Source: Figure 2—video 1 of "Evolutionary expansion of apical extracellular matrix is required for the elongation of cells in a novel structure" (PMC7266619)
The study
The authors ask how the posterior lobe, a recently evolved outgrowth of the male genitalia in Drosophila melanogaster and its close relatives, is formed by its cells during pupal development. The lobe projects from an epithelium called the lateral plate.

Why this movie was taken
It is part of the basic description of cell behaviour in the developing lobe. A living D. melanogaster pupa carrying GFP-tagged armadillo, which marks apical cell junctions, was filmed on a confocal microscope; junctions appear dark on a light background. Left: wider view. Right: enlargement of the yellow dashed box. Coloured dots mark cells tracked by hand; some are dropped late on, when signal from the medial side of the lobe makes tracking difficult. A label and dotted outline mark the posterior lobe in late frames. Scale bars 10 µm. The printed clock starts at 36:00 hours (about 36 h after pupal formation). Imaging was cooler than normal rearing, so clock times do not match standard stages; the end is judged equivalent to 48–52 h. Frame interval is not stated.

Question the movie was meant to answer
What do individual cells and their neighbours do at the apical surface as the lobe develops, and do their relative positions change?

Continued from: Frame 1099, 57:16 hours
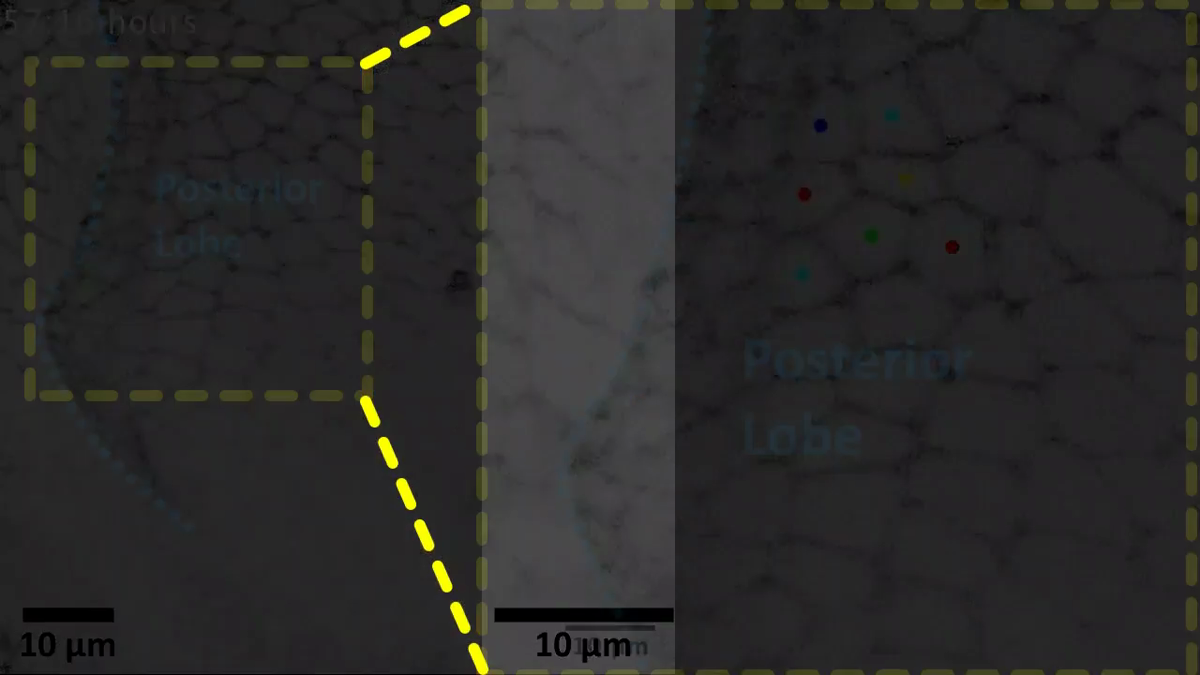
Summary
The lateral plate is an epithelium whose cells stay joined at adherens junctions, so its sheet can change shape without breaking. From 36:00 to 43:42 the tracked cells sheared and their apices fluctuated, while their order held; some drift of the whole organ contributed. Beneath those fluctuations the apices enlarged: the area between five tracked cells grew from about 13 µm² at 36:00 to 21 µm² at 44:37, then more slowly to about 27 µm². Between about 41:30 and 47:00 five cells in and around the patch shrank their apices to dense Armadillo knots and left the surface. One was the tracked upper green cell, gone by 44:26; by 45:43 outer cyan had moved into its place and met blue, a contact that lasted to the end. From about 46:27 a line of dense Armadillo signal lengthened beside the patch, and from about 48:30 a cleft opened along it. By 54:53 the lobe edge was sharp and bowed, and by 57:16 the lobe was distinct. The sheet therefore gained relief while most cells kept their neighbours, probably by growing taller, though height was not visible.

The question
The movie answers this partly. The cells' apices shift, reshape and enlarge, but their relative positions change little. Comparing 36:00, 38:56, 44:37, 54:53 and 57:16 shows nearly the same order among the cells that remain traceable. The resolved rearrangement, at 44:26–45:43, is a neighbour replacing a lost cell: outer cyan gained blue and lost outer red, and an untracked cell came to border yellow. It is not evidence of active intercalation. No tracked cell visibly divides. Within this group, neither widespread neighbour exchange nor division accounts for the lobe, in line with other work that attributes it to a large increase in cell height (PMC7255797). The answer is limited to eleven cells in one animal, seven of them followed to the end. Cells on the medial side became untraceable, and apical junctions cannot show whether height, bending or basal changes drive growth.

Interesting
1. Apices enlarge mostly before relief is obvious. Cells may gain volume, flatten apically before lengthening, or take up area freed by lost neighbours. I am moderately confident of the enlargement, but changing tilt could inflate it. Test it by segmenting whole cells in 3D with a membrane label and measuring apical area, height and volume.

2. Cell loss clusters in time and place. The apices close over roughly 10–60 minutes, at about 41:41, 42:25, 43:42, 44:26 and 46:38–47:00, all within or near the tracked patch; a scan of the later lobe surface showed no other clear case. This could be delamination of dying cells or relief of crowding. I am fairly sure of the losses, not of their cause, and earlier ones could be hidden by dense junctions. Test it with a live caspase reporter and labelled myosin, count losses in several pupae, and block apoptosis.

3. Small apices with dense Armadillo signal lie beside the patch long before the cleft appears near there. They might be constricting cells that place the lobe's medial boundary, or the wall of the furrow that already separates lateral plate from clasper (PMC10937369). I have low confidence, because drift and blur prevent following these cells. Test it with 3D tracking, myosin imaging and laser cuts of junctions before 46 h.

